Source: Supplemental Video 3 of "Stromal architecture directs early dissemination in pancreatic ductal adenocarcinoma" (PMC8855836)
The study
The authors use multiphoton fluorescence and second harmonic generation (SHG) imaging of mouse and human pancreatic tissue to examine how collagen around ducts relates to the behaviour of carcinoma cells.

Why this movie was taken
It is part of the live imaging of tumour explants, which complements images of fixed sections. The tissue is a live slice (about 300-350 µm thick) of a pancreatic tumour from a KPCG mouse (Kras G12D, p53 R172H, Pdx-1-Cre, with a Cre-dependent ZsGreen1 reporter). No drug treatment is mentioned. Carcinoma cells express ZsGreen1, shown here in red; fibrillar collagen, by label-free SHG, is cyan. Single panel. The caption points to two small carcinoma cells lying outside the ductal structures, in periductal collagen. The printed clock runs from 0 to 480 min, 20 min between frames. Scale bar 20 µm. Whether each frame is a single plane or a projection is not stated.

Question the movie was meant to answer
How do individual carcinoma cells in the collagen around ducts behave over several hours, in shape and in position?

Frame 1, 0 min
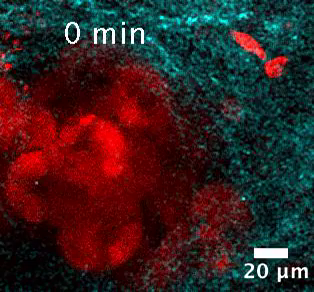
Carcinoma cells in this tumour slice occupy two very different settings: a large, lobed ductal epithelium and the collagen-rich stroma around it. Each cell reporting ZsGreen1 descends from a Pdx1-lineage cell in which Cre also switched on mutant Kras and p53, so a labelled cell outside the duct is most likely tumour-derived rather than a fibroblast or immune cell. The ductal cells form curved, continuous layers around darker spaces, probably lumens or folds. Their uneven ZsGreen1 may reflect expression or depth.

SHG arises from ordered fibrillar collagen, which stromal fibroblasts mainly deposit. Here it fills the periductal stroma as a fine mesh, with brighter strands above the duct; weak SHG within the duct fits an epithelium-filled space.

Two carcinoma cells already sit in this matrix, tens of micrometres from the visible duct edge. One is spindle-shaped, about 25 µm long and 7 µm wide; its neighbour is compact, about 13 µm across, with a short projection, and the two nearly touch tip to body. Elongation suggests a polarised, possibly migratory cell, but one frame cannot show movement, nor whether they left this duct or connect to epithelium out of plane. The next eight hours test whether they hold, reshape or travel along the collagen.

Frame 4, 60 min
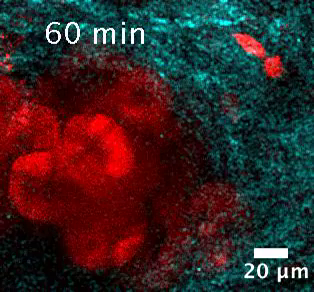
The compact carcinoma cell in the periductal collagen is reshaping without travelling. By 20 min it has stretched to about 20 µm, with a long projection away from its body and a small one at the opposite end. By 40 min the body has rounded up and only short, knobbly extensions remain, and by 60 min these are almost gone, leaving a body about 12 µm across in nearly its starting place. This probably reflects actin-driven protrusions, or pressure-driven blebs, that fail to gain lasting traction on the matrix. Twenty-minute sampling cannot separate the two, and a projection could also have tilted out of plane.

The spindle cell keeps its orientation and its close contact with this neighbour, shortening only slightly, so its elongation has not yet meant migration.

The duct stays a cohesive epithelium. Its central lobe looks rounder and broader, its edge displaced by a few micrometres, but slice settling or focus drift could explain that as well as cell rearrangement. The collagen mesh shows no clear remodelling around either stromal cell.

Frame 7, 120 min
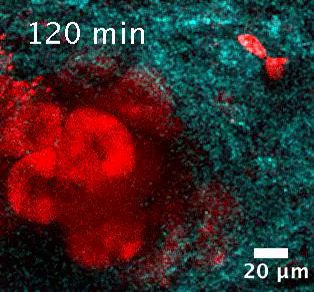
The two stromal carcinoma cells keep extending and retracting while staying anchored where they are. At 80 min the spindle cell draws its far end into a fine tip, lengthening from about 23 to 28 µm. Its neighbour points a projection the opposite way, so the pair forms one nearly continuous line. By 100 min both have pulled back. At 120 min the spindle is blunter, about 21 µm long, while the compact cell has become wedge-shaped, with a new pointed projection to one side. The changing direction suggests repeated probing without stable front-rear polarity. Their narrow junction barely moves, so they may adhere to each other or be one cell with two bulky parts; cytoplasmic ZsGreen1 cannot decide. Nearby collagen shows no lasting realignment.

In the duct, the central lobe gradually resolves into a closed ring around a small dark centre, probably epithelium around a lumen. Its brightening more likely reflects focus drift or tissue shifting than new reporter expression, since recombination happened long ago.

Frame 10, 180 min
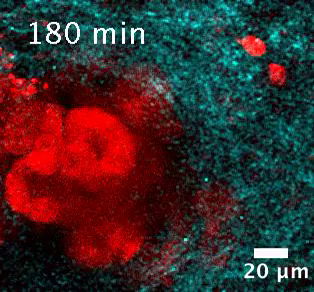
The two stromal carcinoma cells lose their visible contact, which favours two separate cells over one cell with two bulky parts. At 140 min the spindle cell tapers into a neck that merges with its neighbour, the pair spanning about 36 µm. By 160 min the spindle has drawn in its far end by about 5 µm, so its thickened body slides nearly 3 µm toward the narrow remaining contact, while the neighbour points a short tail the other way. By 180 min a gap of about 6-7 µm separates them.

The gap opens from both sides. The former spindle withdraws its near end by about 4 µm and its body slips back to where it was at 140 min, now plump, about 14 by 10 µm, with a thin new tip about 4-5 µm long on its far side. The neighbour, meanwhile, shifts about 4 µm away over the hour. Actomyosin contraction probably drew the neck in as an adhesion gave way. Late abscission of sister cells is possible, though no mitosis was seen, and a thin or out-of-plane tether could persist.

The ductal epithelium stays cohesive, and the collagen mesh shows no clear track or realignment.

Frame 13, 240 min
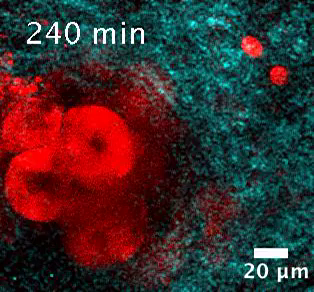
The two stromal carcinoma cells stay separated and become rounder, holding their places in the collagen. By 200 min the former spindle cell has withdrawn its last fine tip, and it remains a smooth oval of about 14 by 11 µm. Its neighbour keeps probing longer: at 200 min it is a teardrop whose point leans to its partner's side but some 45-60° off the line between them, by 220 min a point faces away from the partner while the body backs off by about 3 µm, and by 240 min it is a near-sphere about 11-12 µm across. The gap reaches about 12 µm at 220 min and is about 10 µm at 240 min, yet each centre ends only 1-2 µm from its 180 min position.

The change in probing direction again argues against a stable leading edge. Rounding probably reflects cortical actomyosin tension outweighing weak matrix adhesion. Preparation for mitosis or cell stress could look similar, but neither cell has divided or fragmented.

The duct's lobes show clearer rounded outlines while remaining packed together, and the small lumen-like centre persists. Gradual focus drift could explain this without epithelial remodelling. The collagen around the two cells shows no lasting change.

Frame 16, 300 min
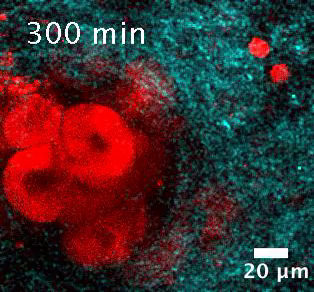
The two stromal carcinoma cells remain compact and without a lasting front, and the gap between them partly closes without contact returning. Both make only small bulges: at 260 min the neighbour has a slight bump toward its partner, and at 280 min the former spindle cell has a short point facing away from it. By 300 min the former spindle is nearly round, about 12 µm across, while the neighbour, about 11 µm, is slightly angular.

Their centres are now about 19 µm apart instead of 23 µm, mostly because the former spindle shifted about 4 µm. Much of that came between 260 and 280 min, when both cells moved about 3 µm the same way, away from the duct. The surrounding collagen and the duct each shifted by only about 0.5 µm or less in that step, so the matrix did not visibly carry them. The cells probably slid within their spaces in the mesh by their own contractions, although a shared movement in depth cannot be excluded. The neighbour returned about 2 µm by 300 min, so this is not sustained crawling. Neither cell divides or fragments, so after an hour or more of roundness, mitotic rounding looks less likely than low adhesion, a resting amoeboid-like state or stress.

The duct stays cohesive, and a dark, lumen-like centre becomes clearer in its lower lobe, possibly through focus drift. At its stromal margin, a ZsGreen1-positive body only 2-3 µm across appears from 260 min, too small to be a whole cell.

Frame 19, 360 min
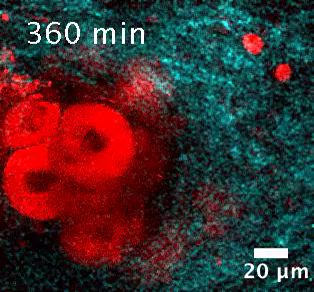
The former spindle cell becomes active again, taking a short step through the periductal collagen away from its neighbour. By 320 min it has pushed out a blunt protrusion about 5 µm long; its front has advanced about 7 µm and its trailing edge has followed by nearly 5 µm, so the whole cell has moved rather than merely stretched. By 340 min the protrusion has merged into a pointed oval about 14 by 11 µm, which then nearly holds its place to 360 min. The neighbour stays compact, about 10 µm across, and drifts about 2 µm the other way.

Their centres are again about 24 µm apart. The two cells move in different directions, and the collagen around them shifts by less than about 0.5 µm while the step occurs, so neither tissue drift nor matrix rebound accounts for it in this plane. Protrusion with brief traction is the likeliest cause. The step of about 5 µm largely reverses the previous hour's shift, so the cell gains no new ground. Renewed protrusion makes terminal stress less likely for this cell. Collagen changes are too variable to show remodelling.

The ductal lobes stay cohesive. The central lumen-like space looks wider and another lobe now looks more ring-like, as a slowly drifting focal plane could produce.

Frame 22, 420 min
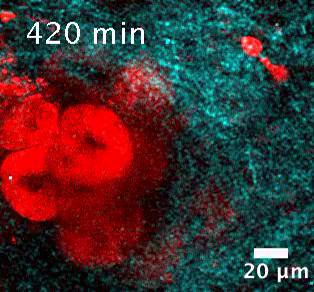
The neighbouring stromal carcinoma cell becomes polarised again and reaches toward its former partner while its body holds its place. It is still round at 380 min and at 400 min shows only a faint, short tail on its far side. By 420 min that tail is gone and the cell has reversed its direction: a beaded process about 9-10 µm long tapers from the cell body to the partner's edge, whereas the bodies have moved only 1-2 µm. If it grew in this plane, its tip advanced about 0.5 µm/min on average, plausible for actin-driven protrusion. Its bulges may mark squeezing through collagen pores.

The process follows roughly the axis of the neck lost by 180 min, so a matrix channel or persistent tether could guide it, and an existing strand may have drifted into focus. True re-adhesion is unproven. Renewed protrusion makes terminal stress less likely for this cell too.

The partner stays oval, with a small point facing away. The duct remains cohesive; its central lumen-like space narrows to a slit, from either focus drift or luminal deformation.

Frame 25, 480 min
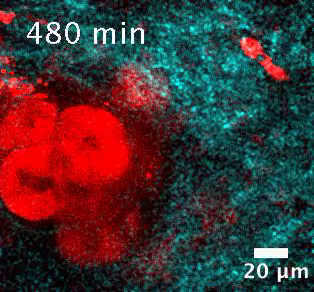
The neighbouring carcinoma cell converts its thin process into a spindle-shaped body while its rear stays in place. At 440 min a fine strand still reaches the partner. By 460 min that tip has pulled back, leaving a gap of about 3 µm, and the process has thickened. At 480 min the cell is about 20 µm long and 7-8 µm wide, its far end almost unmoved. Cytoplasm probably flowed into the anchored process, which favours a real protrusion over a strand drifting into focus, without the rear release needed for crawling.

The partner stretches toward it, to about 16-17 µm, and the two touch or nearly touch; adhesion remains unproven.

The originally compact cell is now the spindle and the original spindle the stouter oval, with the pair again in line close to where it began. Over eight hours these cells were highly plastic in shape but gained little ground, perhaps confined by the matrix or lacking stable polarity. Neither visibly divided, and the collagen shows no clear track.

The duct stays cohesive. Its central lumen-like space, still a slit at the start of this hour, almost disappears, which could mean closure of the space or a plane that has drifted past it.

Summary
In this tumour slice, a cohesive carcinoma epithelium sits within fibrillar collagen, and two ZsGreen1-labelled carcinoma cells occupy the periductal matrix outside it. Both cells repeatedly extended and retracted, probably as actin-driven protrusion competed with actomyosin contraction and weak adhesion.

From 0 to 160 min the two touched or nearly touched; one stayed mostly spindle-shaped until 140 min while its compact neighbour probed in changing directions. Their connection was gone by 180 min, as one cell withdrew its neck and the other backed away. Both then rounded up, staying compact to about 300 min with only small bulges. By 320 min the former spindle cell protruded and stepped about 5 µm, its rear following, while the collagen around it barely shifted. By 420 min its neighbour, which had pointed a tail the other way 20 min earlier, sent a process of about 9-10 µm toward it. By 480 min that neighbour had become the spindle, while its partner remained a stouter oval, and the pair lay in line again near its starting place.

No division or death of the two cells was visible, and the collagen showed no clear remodelling, although this noisy SHG would hide changes in single fibres. The duct stayed cohesive. Its slow brightening, its changing lumen-like spaces and the fading of a third, blurred labelled body in the stroma could all reflect focus drift.

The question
Individual carcinoma cells in periductal collagen can change shape strongly within 20-60 min yet barely relocate over eight hours. Lengths ranged from about 10 to 28 µm, whereas each cell's centre ended only about 2 µm from where it began, after excursions of up to about 6-7 µm. Frames at 0, 120, 240 and 480 min show the elongated, rounded and re-elongated states; 300-320 min shows the clearest step, and 400-420 min the reversal and long process. Such probing without progress resembles breast cancer cells in porous collagen gels, which often sit in a pseudopodial state, perhaps testing directions before switching to another phenotype (PMC6853323).

The movie answers clearly for these two cells in the imaged plane, but only partly in general. Two cells, 20-min sampling and unknown depth leave typical behaviour, movement in depth and escape from the duct unresolved.

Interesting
1. The cells were on average longer when touching or nearly touching (0-160, 420-480 min; means about 20 and 18 µm) than when apart (about 15 and 13 µm). The link is loose: the former spindle stayed about 15-17 µm long after contact returned. Contact could promote polarity, or elongation could simply bring them together. Shared matrix strain is unlikely for the two clearest displacements, at 280 and 320 min, because the collagen moved about 0.5 µm or less. Confidence is low with one pair. Tracking many pairs and singles, with E- or N-cadherin blockade, would test this.

2. The neighbour's process at 420 min followed roughly the axis of the connection lost by 180 min. A collagen channel, persistent tether or retained polarity could guide it. I am fairly confident of the shared axis, but not of the cause. Fast 3D imaging with a membrane reporter and high-resolution SHG, then laser cutting any tether, would distinguish these.

3. Small ZsGreen1-positive bodies, some only a few micrometres across, lie beside the duct on the side away from the pair. A few are there at 0 min, and the number seen rises about threefold by 160 min, then stays level; one or two more appear at the duct's stromal margin from 260 min. They could be apoptotic fragments, phagocytes containing tumour material, or thin sections through cells, and focus drift could produce the rise. Their presence is clear; their identity is not. Caspase, macrophage and nuclear labels in z-stacks would help.

